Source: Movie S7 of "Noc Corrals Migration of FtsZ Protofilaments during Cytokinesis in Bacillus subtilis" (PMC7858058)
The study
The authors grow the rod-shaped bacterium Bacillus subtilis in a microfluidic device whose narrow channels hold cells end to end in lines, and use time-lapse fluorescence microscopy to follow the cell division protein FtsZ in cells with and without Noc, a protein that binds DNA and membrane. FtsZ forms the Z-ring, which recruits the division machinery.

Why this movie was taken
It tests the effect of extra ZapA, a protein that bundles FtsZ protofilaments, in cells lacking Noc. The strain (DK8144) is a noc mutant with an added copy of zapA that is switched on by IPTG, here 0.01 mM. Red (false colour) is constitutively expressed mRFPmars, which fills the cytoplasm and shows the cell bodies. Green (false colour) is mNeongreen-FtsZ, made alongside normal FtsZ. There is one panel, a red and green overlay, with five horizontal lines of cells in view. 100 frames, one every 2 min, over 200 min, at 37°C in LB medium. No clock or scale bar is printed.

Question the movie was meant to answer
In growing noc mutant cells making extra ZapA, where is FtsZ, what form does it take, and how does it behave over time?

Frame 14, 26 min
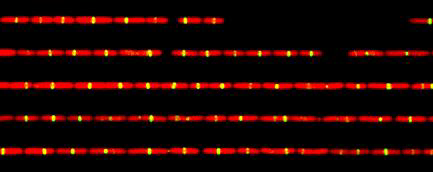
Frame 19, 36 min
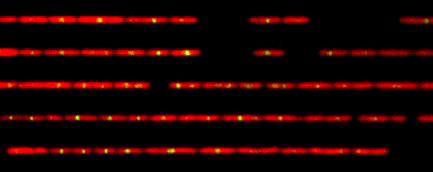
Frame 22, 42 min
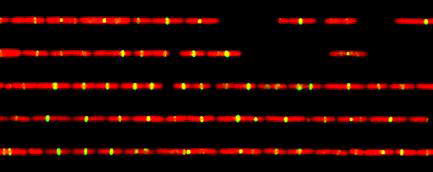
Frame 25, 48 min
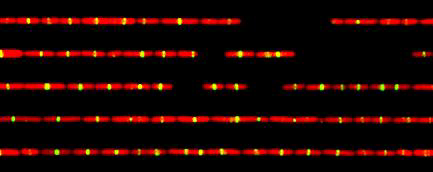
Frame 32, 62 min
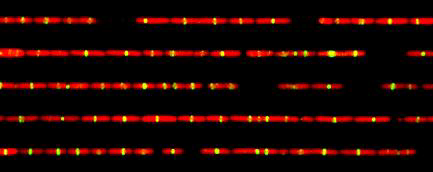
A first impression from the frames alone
Both members of a tandem pair can divide, one after the other. Seen: one ring shrinks to a dot and is lost while its neighbour stays bright, then the neighbour follows. In the fourth line the two mRFPmars gaps open about 26 min apart, cutting off a short compartment. Inference: adjacent rings are both competent, but constriction is staggered, perhaps because divisome components commit to one ring first and are then reused by the other. The delay is close to the estimated doubling time, so the second ring could be waiting for a new cycle's supply.

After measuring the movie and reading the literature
Two side-by-side division rings close in turn
In bacteria lacking Noc and making extra ZapA, two division rings sitting side by side were lost one after the other in 4 of 14 pairs followed, 6 to 30 minutes apart, and in 2 of those pairs a clear cut opened at both sites.

A dividing Bacillus cell normally builds one FtsZ ring, closes it, then clears it. In this noc mutant with extra ZapA some cells carry two tight rings side by side. What cannot be tested comes first: the movie has no late division protein, septum dye or DNA label, so why one ring closes before the other is open.

What is seen is sequential loss in 4 of 14 close pairs. In 2 of the 14 a clear gap in the cytoplasmic marker opens at both sites. In the line 4 example the right ring becomes a dot and is gone at 24 min, with a gap by 28 min; its neighbour shrinks over many frames and a second gap opens at 52-58 min. In line 5, gaps begin at 46 and 58 min and both fall to about 0.4 of the local signal. Two further pairs lose their rings in turn, but the second gap is shallow and one is cut off by the end of the movie. One pair was lost together. Eight could not be followed to an outcome.

The reader's mechanism fares less well. Delays were about 30, 10-12, 6-8 and 12 min against a doubling time of 27 min, so only 1 of 4 fits 'about one generation'. Ordinary rings one cell apart differ by a median of 8 min, and four random draws match or exceed the tandem mean in 19% of trials. Independent maturation is therefore enough, but four cases cannot exclude commitment and reuse. Three facts lean against my reading: the tandem mean is above the baseline mean, the first case lies beyond its 90th percentile, and the downstream ring went first in 4 of 4.

Close pairs are not unique to this strain: 13 detected here, 37 in the noc mutant without added ZapA, none in wild type or ZapA-labelled noc cells at the main setting, with counts depending on threshold. In the noc stretches inspected, pairs widened or dispersed; no full fate count was made, so a role for ZapA is inference.

The source paper describes condensed, less mobile rings and no double division; Fig 6D shows some close pairs without comment. The nearest precedent is in Min mutants, with doublet rings and consecutive minicell divisions (PMC2844427), and offset multiple divisions in minD (PMC7078482). What remains new is two clear cases in a different genotype: a modest new setting for a known kind of event.

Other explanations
1. Divisome commits to one ring, then is reused by the other (reader's view; about 25%). For: one ring constricts while the other stays wide; repeated use of a divisome is argued for Min mutants (PMC2844427). Against: delays overlap those of ordinary neighbours; one pair was lost together. Needs FtsW or Pbp2B imaging, which cannot be run here.
2. Second ring waits a whole cell cycle for supply (about 5% as a general rule). For: A only, 26-30 min against a 27 min doubling time. Against: B, C and D at 6-12 min (3 of 4).
3. Second ring never divides and is dismantled by Min or loses FtsZ to a new ring (about 10% as the general account). For: new rings appear beside the survivor in A, B and D as it fades; the second gap is shallow in C and D. Against: gaps open and deepen at both sites in A and B.
4. Focus, bleaching or flow. Rejected for A and B: gaps persist over many frames after the dips.

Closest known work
PMC2844427 (van Baarle & Bramkamp 2010; passages read), nearest: in B. subtilis minJ and minCD mutants FtsA-YFP rings form doublets, and consecutive divisions give up to four minicells in a row. Same: double rings and repeated nearby division. Differs: Min mutants, FtsA label, and the second ring comes from one retained after septation rather than from a pair present before the first cut.
PMC7078482 (Yu et al. 2020, same group and device; passages read): minD cells keep several rings and show multiple divisions per compartment 'simultaneously or slightly offset from one another'. Same: staggered or simultaneous closure. Differs: Min defect, not specifically close pairs.
PMC7858058 (source, opened): ring splitting in noc; no double division.
Left as new: two clear cases of pre-divisional close pairs cutting twice in noc cells with extra ZapA and no min mutation in the genotype.

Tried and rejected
Automatic fate tracking failed across flow jumps, so fates were scored from strips by eye. The detector missed B, so 14 is a lower bound on pairs. The line 4 triple (frames 25-45): outer ring closes at about frame 37; the second gap was not resolved. The line 3 pair at frames 65-75 and the line 2 and line 5 pairs at frames 43-58 left the field or were ambiguous. DNA content of the short compartment cannot be told. Not run: closing order against ring age, left/right order in ordinary neighbours, and a full fate count in S2.

